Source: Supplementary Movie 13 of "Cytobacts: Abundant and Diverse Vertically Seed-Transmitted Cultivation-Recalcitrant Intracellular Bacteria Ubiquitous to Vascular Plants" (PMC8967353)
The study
The authors survey over 100 genera of field plants by live bright-field microscopy, looking for bacteria associated with plant cells, alongside culture tests and DNA sequencing on selected plants. They use the movement of small particles as one criterion and sort the plants by what is seen.

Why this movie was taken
It is one of the example plants in the survey. By number it is Araucaria excelsa, rachis tissue (apparently the "pine" of the text). Tender tissue was surface-sterilised, cut by hand into sections about 30-50 µm thick, rinsed and mounted in filtered sterile water or very dilute safranin; which was used here is not stated. Single bright-field panel, 100x oil objective (1000x), no fluorescent marker. There is no scale bar. The printed clock runs from 00:00:00 to 00:00:21, apparently 21 s. Whether focus was adjusted during filming is not stated.

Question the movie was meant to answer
Are small particles visible inside or between the cells of this fresh tissue, and do any of them move?

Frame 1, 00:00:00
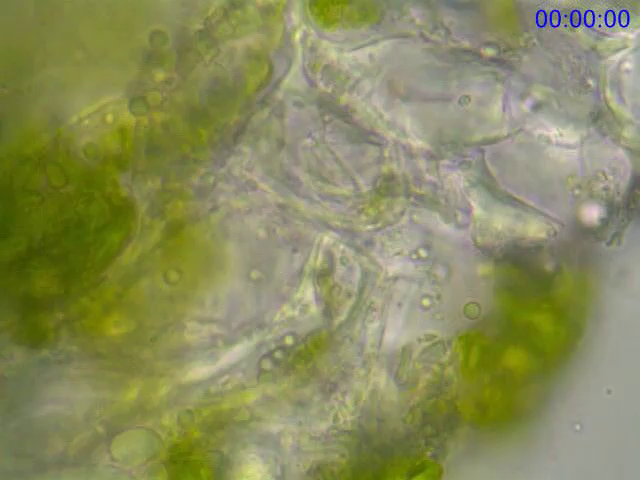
This is a hand-cut piece of rachis, the leafy shoot axis, apparently from the conifer Araucaria. In such an axis, chloroplast-filled parenchyma photosynthesises, while paler cells store water and metabolites in large vacuoles pressed against their walls by turgor. In living cells, a thin layer of cytoplasm streams along actin and carries plastids and oil bodies. Conifers also make resin, which cutting can release as droplets.

Here chlorophyll-rich tissue forms dense masses, partly out of focus because the section is thick, beside nearly clear compartments bounded by refractile walls. The clear cells could be intact and vacuolate or opened by the blade; I cannot see a plasma membrane to decide. Several hold particles: one round body lies alone in a pale cell, a granular cluster sits in another near the cut edge, and smooth spheres of mixed size are scattered between the chloroplast-rich areas. Their roundness and size range suggest oil or resin droplets, plastids or vesicles from damaged cytoplasm at least as readily as bacteria. A few specks also lie in the mounting fluid outside, so some particles may be debris or released contents.

The test is whether any particles move, and whether by jitter, streaming or directed swimming. One frame cannot show that, and motion alone would not prove bacterial identity.

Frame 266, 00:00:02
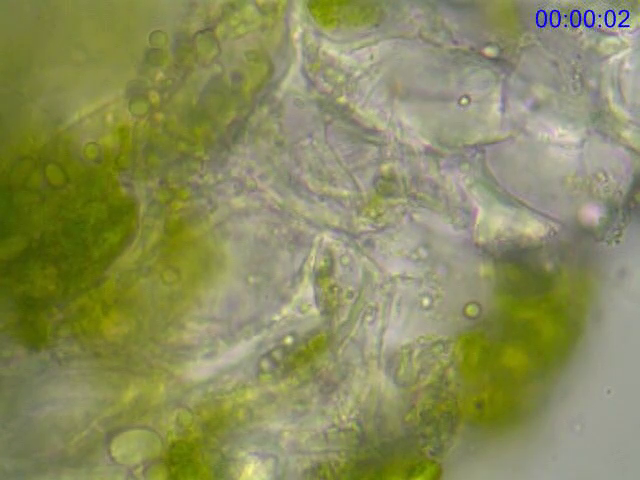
Some round bodies in the section are free to move while most are held. In the pale compartment beside the dense green mass, at least four bodies shift at random from moment to moment; the two larger ones wander by roughly a quarter to a third of their width within two seconds. Their steps are largely unrelated to each other, so neither flow nor movement of the section carries them. This is what Brownian motion in watery sap or released cell fluid looks like, and it needs no swimming; they could be oil droplets, vesicles, plastid remnants or bacteria.

The lone body in the other pale cell, the granular cluster and the spheres by the green tissue at the edge do not shift measurably over the same time. Since bodies of similar or larger size jitter in the first compartment, the lone one is probably held by cytoplasm, gel or wall. I see no streaming or directed swimming.

The change at about two seconds is a focal shift, because walls and particles alter contrast together; the lone body's new bright centre is not a change in the body itself. Smooth bodies along the green cells, including a large pale one, stand out better, and their size range fits droplets, swollen plastids or vesicles better than a uniform bacterial population.

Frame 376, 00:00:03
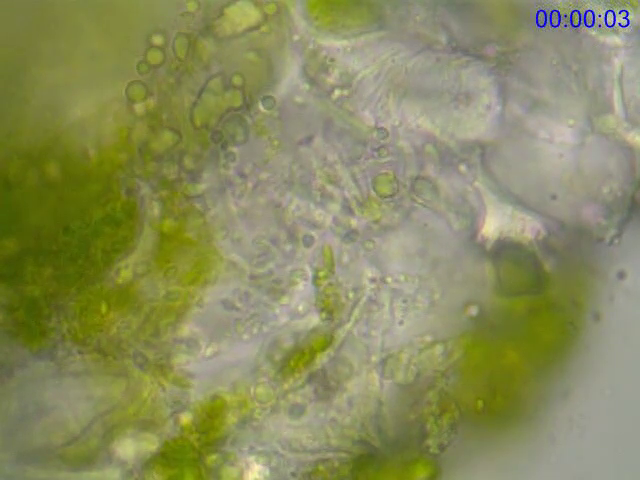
The section's contents stay in place while the focus moves gradually to another depth, so what changes is which layer of the cells we see. The lone body in the pale cell fades where it sits, without crossing the cell, and the granules in the neighbouring cell blur out too; neither has swum off or dissolved.

The new layer holds many more inclusions. A sharp-rimmed green sphere comes into focus in the middle tissue, and beside the chlorophyll-rich cells round bodies lie next to larger, irregular ones. The green tint suggests swollen chloroplasts or oily droplets that have taken up chlorophyll, though green tissue above or below could also tint them. The irregular outlines argue against free liquid droplets, which surface tension would round up; confined, viscous or membrane-bound material fits better. The pale central tissue also shows many small round to oval bodies, probably plastids, vesicles or cytoplasmic remnants, though bacteria cannot be excluded by shape. I can follow none of them moving independently.

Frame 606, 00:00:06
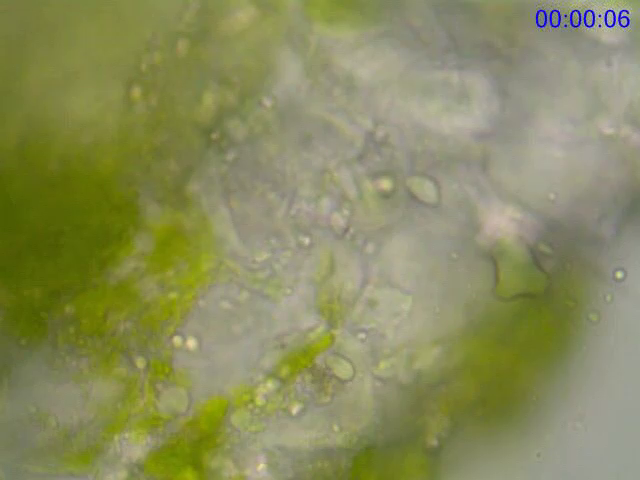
The tissue holds its contents in place again while the focus moves deeper or shallower, and I can follow no streaming or swimming. A fine speck in the pale central cell goes from dark to bright without leaving its spot, and paired spheres beside the green tissue also stay put. Even a body outside the section keeps its position, perhaps stuck to the glass, so stillness here says little about whether particles are alive.

The green sphere's centre brightens and loses much of its green as it defocuses, as a small lens would. That favours a refractile oily or resinous droplet and weakens the swollen-chloroplast reading. Its neighbour proves tapered rather than round in this plane, which suggests a plastid or a membrane-bound or confined body; a pit or small gap between cells is also possible.

Between the pale cells and the green tissue, a compartment shows inward-curving sides, probably an intercellular space moulded by bulging neighbours.

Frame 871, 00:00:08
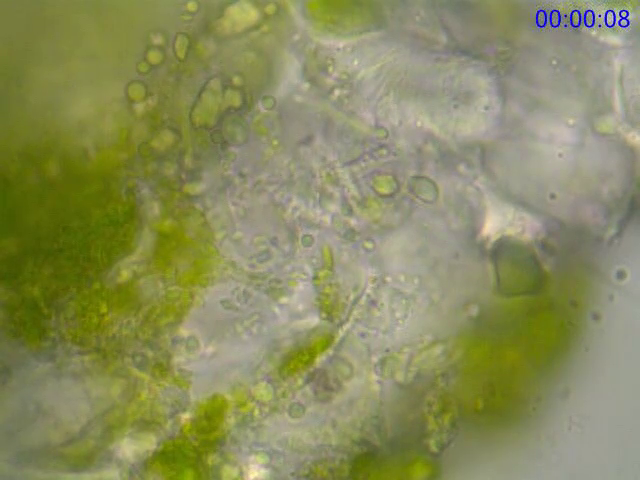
The tissue keeps its contents in place while the focus turns back: it reaches its far limit soon after 6 s and returns, fastest at about 7.5 s, to the layer seen near 4 s. The return is a useful test of holding. The specks in the pale cells, the green sphere and its tapered neighbour reappear where they were, so they are probably held. The two fine specks now dark in the upper pale cell lie beside the lone body's place, not at it; they were there at 4 s too, and the lone body itself is still out of focus. I see no streaming or swimming, though small jitter would be hard to detect during refocusing.

This layer shows again how abundant the inclusions are. Spheres of graded size and larger, irregular bodies line the chlorophyll-rich tissue, as expected of oil droplets or of vesicles and swollen plastids from cut cells. The pale central tissue holds many small round to oval bodies, some beaded along a thin line, perhaps a wall or cytoplasmic strand; plastids, droplets and bacteria all remain possible.

The sphere in the middle tissue regains its green when sharp, so its earlier fading does not count against a chloroplast. The supposed intercellular space now has straighter sides, making that identification less secure; a cell corner or trapped droplet also fits.

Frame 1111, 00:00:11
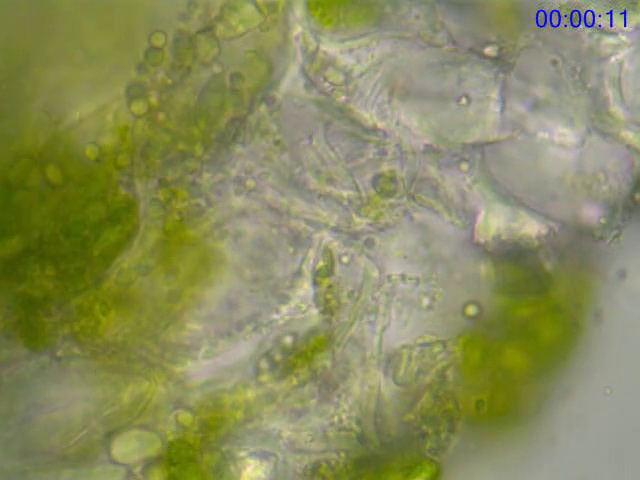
The tissue keeps its architecture while the focus goes on back, slowly at first and faster from about 10 s, to the layer seen at about 3 s. The walls sharpen again: the pale cells bulge as rounded compartments, and a bright wedge with inward-curving sides lies where they meet, as expected of a wall junction or intercellular space. Their rounded shape fits turgor, but stiff walls alone could also hold it.

The lone body in the pale cell reappears with its bright centre at the spot where it faded some seven seconds ago, without a measurable shift. A body of this size free in watery sap should have wandered, so it is probably held by cytoplasm, gel or wall.

Slender paired outlines, probably walls of narrow or obliquely cut cells, run through the central tissue. The tapered neighbour of the green sphere gives way to one such outline, which favours a gap or cell profile over a plastid. The sphere darkens beside irregular green material, so chloroplast and pigmented droplet both remain possible. The beaded granules stay in line, probably held by a wall or strand. I see no streaming or directed swimming; jitter is hard to judge while the focus moves.

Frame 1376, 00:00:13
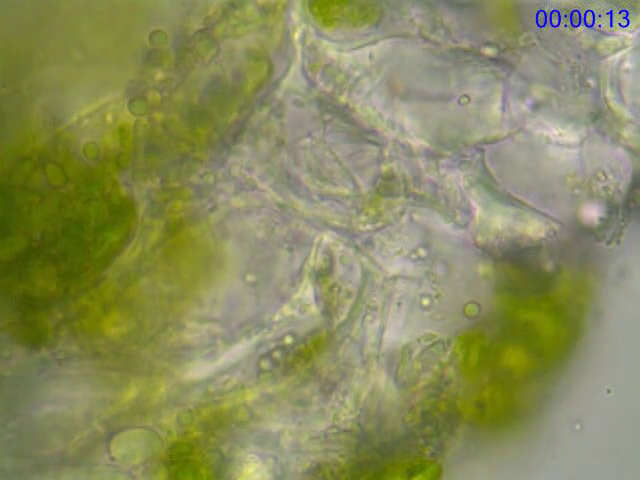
Two kinds of inclusion behave differently here as the focus moves slowly back almost to its opening layer. In the pale compartment beside the dense green mass, two of the bodies that jittered at the start are still jittering at random, so their surroundings are still fluid after more than ten seconds. A larger sphere in the same area, sharp at the start, cannot be made out although the focus has nearly returned; it has probably drifted to another depth, as a free body would.

The lone body in the other pale cell stays put and changes from a bright centre to a thin, clear-looking ring, and the larger sphere beside the green tissue does the same in step. That shared change points to smooth, weakly refractile bodies at similar depths, such as lipid droplets or vesicles; a round bacterium cannot be excluded by outline alone.

A granular cluster sharpens in the pale cell near the cut edge, where it lay at the start, so this material is probably settled or held in cytoplasm. The beaded granules fade, but a short row of droplets beside the lower chloroplasts stays aligned, perhaps confined in a narrow cell or gap. The wedge between the bulging cells has a continuous, inward-curving outline, which strengthens the intercellular-space reading. I see no streaming or directed swimming.

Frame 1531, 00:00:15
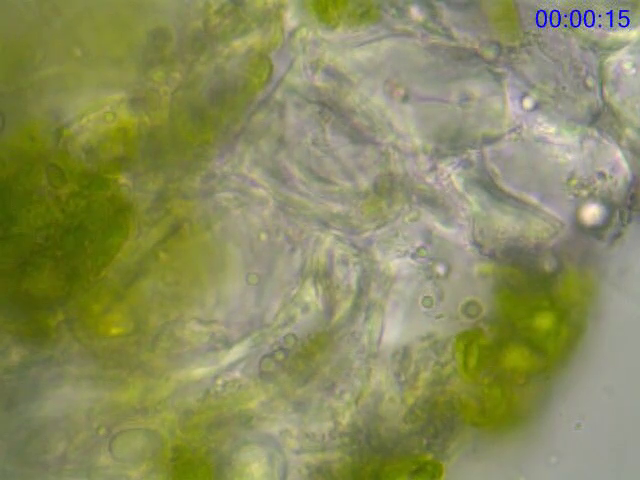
The freely moving bodies go on jittering in the pale compartment beside the green mass, clearest during the nearly steady focus around 14 s. Three of them wander by small random steps while the sphere beside the edge tissue does not move measurably, so the motion belongs to the bodies and fits Brownian motion in a fluid space. It does not say whether they are droplets, vesicles or bacteria.

Elsewhere the cells hold their contents as the focus passes its opening layer, drifting slowly and then faster, into a layer not seen before. The lone ring fades to a dark smudge where it sits, while a body just beyond its cell's end wall brightens. The two therefore lie at different depths or differ in refractive index, and nothing has crossed the wall.

The large sphere at the cut edge gains a bright centre inside a dark surround, as a strong lens would. A released resin or oil droplet is likely, though an air bubble is possible. Brighter green bodies emerge within the nearby green mass, probably chloroplasts packed in a cell. The granular cluster stays in its pale cell and the droplet row stays aligned, so both are probably confined or held.

One speck in the mounting fluid fades in place as it leaves the focal plane. I see no streaming or swimming.

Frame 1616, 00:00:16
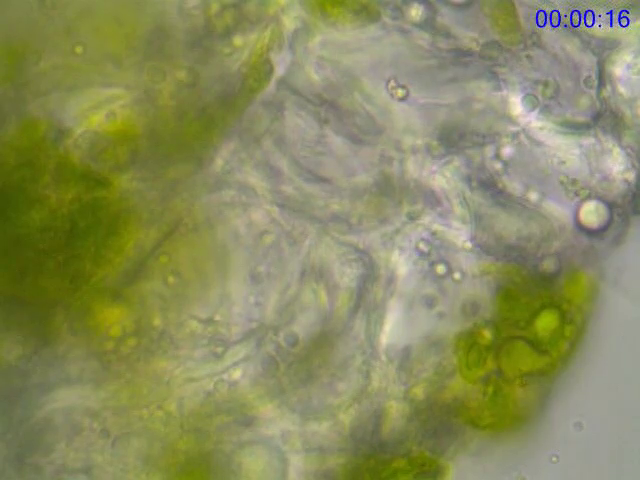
The cells keep their contents in place while the focus moves on, slowly at first and then faster. The green mass at the cut edge now resolves into one smooth, bright green globe beside larger arched outlines. That is less like the packed, lens-shaped chloroplasts I suggested and more like swollen plastids or chlorophyll-tinted droplets, as cutting damage could produce.

The large edge sphere widens into a pale disc with a narrower dark rim. This favours a resin or oil droplet over an air bubble, which usually keeps a broad dark rim. In the pale cell, the smudge disappears, while a body farther along resolves into a tight cluster of two or three granules. They could be droplets, plastid fragments or bacteria, and their pairing alone does not show division.

Small bright beads also appear along the wall of the neighbouring cell, where cytoplasm or the wall may hold them. I see no streaming or swimming; fine jitter remains unresolved.

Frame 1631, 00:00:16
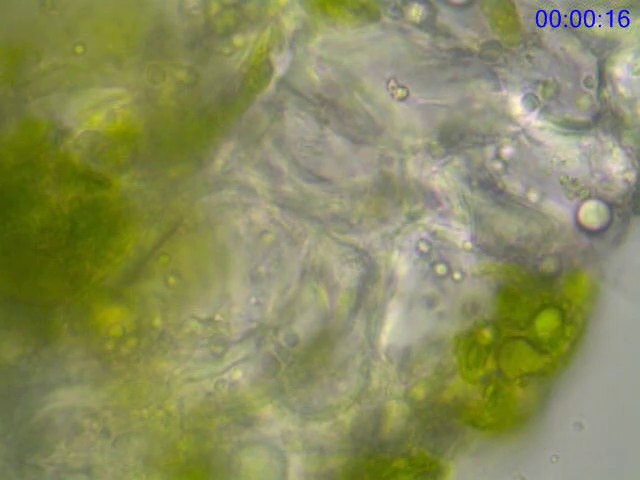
The cells show no visible reorganisation within this fraction of a second, and the focus changes only slightly, making this a cleaner test for movement than the longer refocusing intervals. The granule cluster in the pale cell, the beads along the neighbouring wall and the granular material beside the large edge droplet all keep their positions and spacing. Fast, directed swimming should have shifted a particle noticeably even in this time, so I see no evidence of it among the resolved bodies. Slow streaming or slight Brownian jitter could still be too small to detect, and the stillness cannot tell trapped bacteria from droplets or plastid fragments.

The three droplets beside the green tissue gain crisper dark rims, and the green globe's boundary sharpens, both without moving. These small focal changes again fit smooth, refractile bodies, but do not settle whether the globe is a swollen plastid or a pigmented droplet.

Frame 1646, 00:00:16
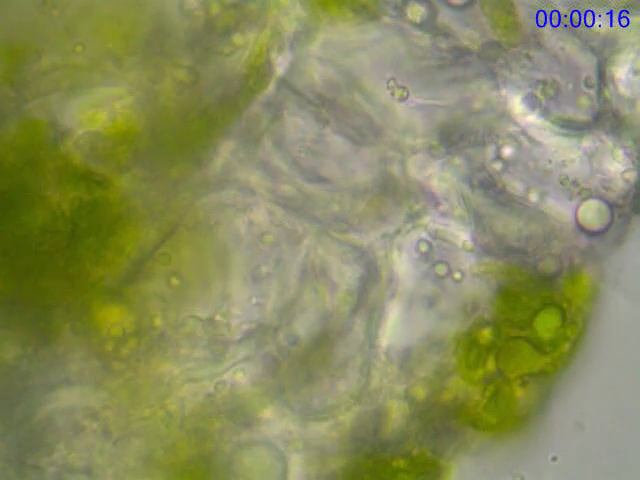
The cells again keep their contents in place during this fraction of a second, while a slight focus change resolves the inclusions better. Beside the large edge droplet, the granular material separates into a short chain of small, faintly greenish clumps. The larger clumps keep their positions, so they are probably held in residual cytoplasm or against a wall. Their tint and uneven size suggest plastid fragments or small plastids more than a uniform bacterial population, though neighbouring tissue could lend the colour. Finer specks nearby look different, but I cannot tell jitter from refocusing.

In the adjoining rounded cell, a green body looks more granular while the smooth sphere touching it darkens. The first is probably a chloroplast and the second a droplet or vesicle, so damaged and intact-looking organelles may lie together. The paired granules in the pale cell stay together beside a thin line, perhaps a strand or wall edge. I see no streaming or swimming.

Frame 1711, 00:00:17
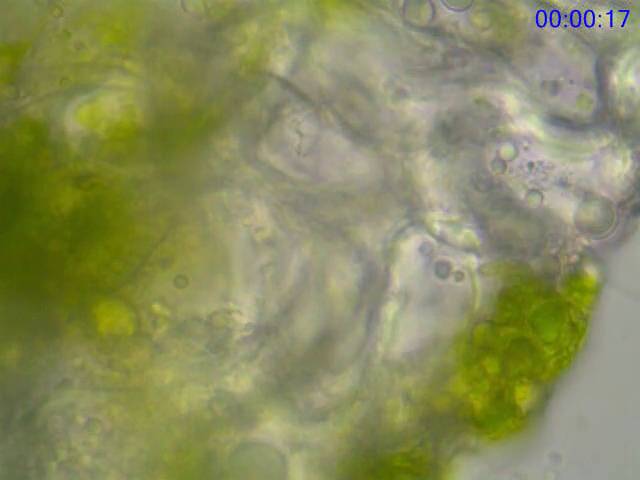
The cells keep their architecture while focus moves quickly at first, pauses, then creeps on, exposing a finer population of particles. In the rounded cell beside the large edge droplet, a loose cluster of tiny dark granules emerges between the larger droplets. They are probably fragmented cytoplasm, small lipid bodies or plastid debris, but are small enough that bacteria remain possible. The larger speck at the cluster's edge holds its place through the pause, so it is probably held. The finest ones appear as focus changes, and I cannot follow them well enough to tell jitter from refocusing.

The three droplets beside the green tissue darken in place and the edge droplet loses its contrast, again as refractile bodies do. Around the fading green globe, the edge tissue now resolves into many small, closely packed rounded green bodies. This revives the packed-chloroplast reading I had downgraded, with the globe as a separate inclusion among them. A thin, kinked line also sharpens in the central pale cell, perhaps a wall fold or cytoplasmic strand. I see no streaming or swimming.

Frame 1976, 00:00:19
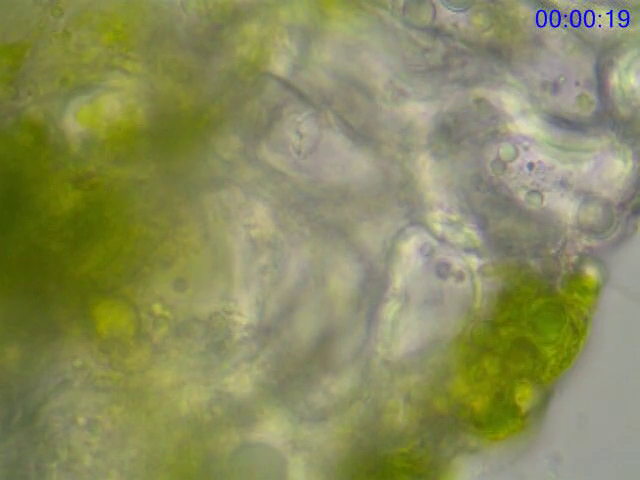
One minute dark speck moves freely in the cell above the rounded edge cell, while the larger inclusions stay held. It sharpens near a small green body, shifts unevenly from moment to moment and blurs out as the focus moves away. When the focus comes back, a like speck sits displaced by about half the green body's width, while the green body itself has not moved. It is probably the same speck, and an erratic path of this kind fits Brownian motion in watery sap; debris, a small lipid body or a bacterium are all possible.

The focus goes away, pauses and returns almost to its starting layer, so the interval also tests holding. In the rounded cell, the droplets and the darkest granule reappear with the same spacing, as do the grouped spheres in the neighbouring pale cell; these are probably held by residual cytoplasm, gel or wall. In the compartment beside the dense green mass, a round body still jitters.

At the far layer, a second sphere appears touching the lower droplet: the inclusions are stacked through the cell's depth, and this is not budding or division. Another dark speck in the cell above sharpens and stays put during the pause, so held and free particles share that cell's outline. The kinked line in the central cell lies within an oval outline, making a wall fold or pit more plausible than a cytoplasmic strand.

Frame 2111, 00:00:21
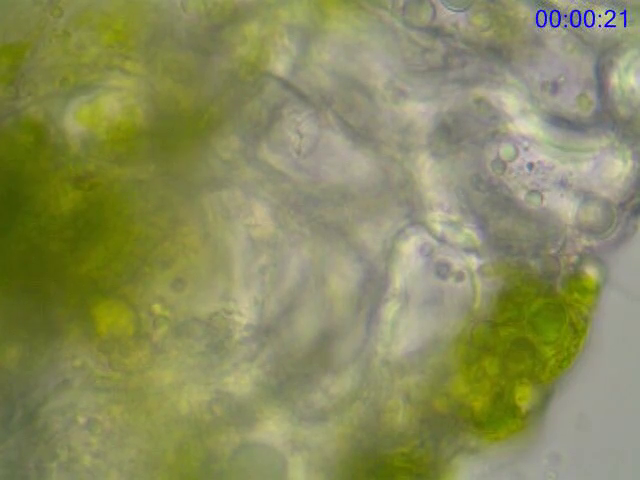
The minute speck in the cell above the rounded edge cell keeps wandering, now with the focus almost steady. Over about a second it works its way, unevenly, toward the small green body, a distance of roughly a third of that body's width, and ends close against its edge; the green body stays still. The path is short and the net shift modest, so Brownian motion in watery sap, perhaps with a slow drift, explains it without swimming. A round body in the compartment beside the dense green mass also jitters.

In the rounded cell at the cut edge, the droplets, the darkest granule and the tiny granules around it all stay put, as do the grouped spheres in the neighbouring pale cell. That fine material is therefore probably held in residual cytoplasm or gel, although motion below the image noise cannot be excluded. Small size alone does not decide whether a particle moves: the jittering round body is far larger than these still granules, so the fluidity of its surroundings probably matters more.

I see no streaming and no sustained directed swimming. The movie therefore shows many held particles and a few that jitter, but nothing that identifies bacteria. Stillness does not exclude them either.

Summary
Green parenchyma packs the cut rachis beside pale, probably water-storing cells. In intact cells, turgor presses a thin, often streaming cytoplasm against the wall, and cutting can empty or damage cells; I could not tell which pale cells were alive. Most of what changed was the focal layer: it left the opening layer at 2 s, turned back soon after 6 s, passed the opening layer again at about 14 s, and went on into a new layer, turning back slightly near 19 s.

Against this, two populations of inclusion stood out. Most spheres, droplets and granules were held: the lone body and the granular cluster in pale cells were where they had been when their layer returned at 13-14 s. A few moved freely. In the pale compartment beside the dense green mass, at least four round bodies jittered at random at 0-2 s, and three still did at 14 s. At 17-21 s a minute speck wandered in a cell near the cut edge by about half the width of a small green body there. At 16-17 s, the cut edge showed a large refractile droplet, a green globe and packed green bodies. No cell visibly divided, burst or streamed.

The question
The movie answers this largely with yes. Small particles are clearly visible within what look like cell outlines; whether any lie between cells is uncertain, because layers overlap in a thick section. Some move: the jittering bodies at 0-2 s and 14 s and the speck at 17-21 s shift at random while neighbouring bodies stay fixed, as Brownian motion in fluid would make them. I saw no sustained swimming or streaming. Identity is not answered. Moving particles of 1 µm or less were seen in banana cells, and were interpreted there as bacteria using vital stains and other tests (PMC4038436), but jitter alone cannot separate droplets, plastid remnants, debris and bacteria.

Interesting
1. Round bodies jitter in one compartment (0-2 s, 14 s) while a lone body and much finer granules stay fixed in other cells (0-14 s, 19-21 s). Size does not predict motion, so residual cytoplasm or gel may hold some, while watery sap or released fluid frees others. I am fairly sure of the difference, unsure of its cause. Fixed-focus tracking with plasmolysis and a viability stain would test this.

2. A smooth green globe lies among smaller green bodies at the cut edge (16 s). It could be a swollen chloroplast or a lipid or resin droplet carrying chlorophyll; confidence is low. Chlorophyll autofluorescence with a neutral-lipid dye, in iso-osmotic medium versus water, would help distinguish them.

3. The compartment with inward-curving sides (6 s) looks greenish inside. It may be a liquid-filled intercellular space, a resin pocket or a cell corner tinted by tissue above or below. I am moderately sure of its shape, not its contents. Confocal stacks with a wall dye, plus resin staining, would test this.

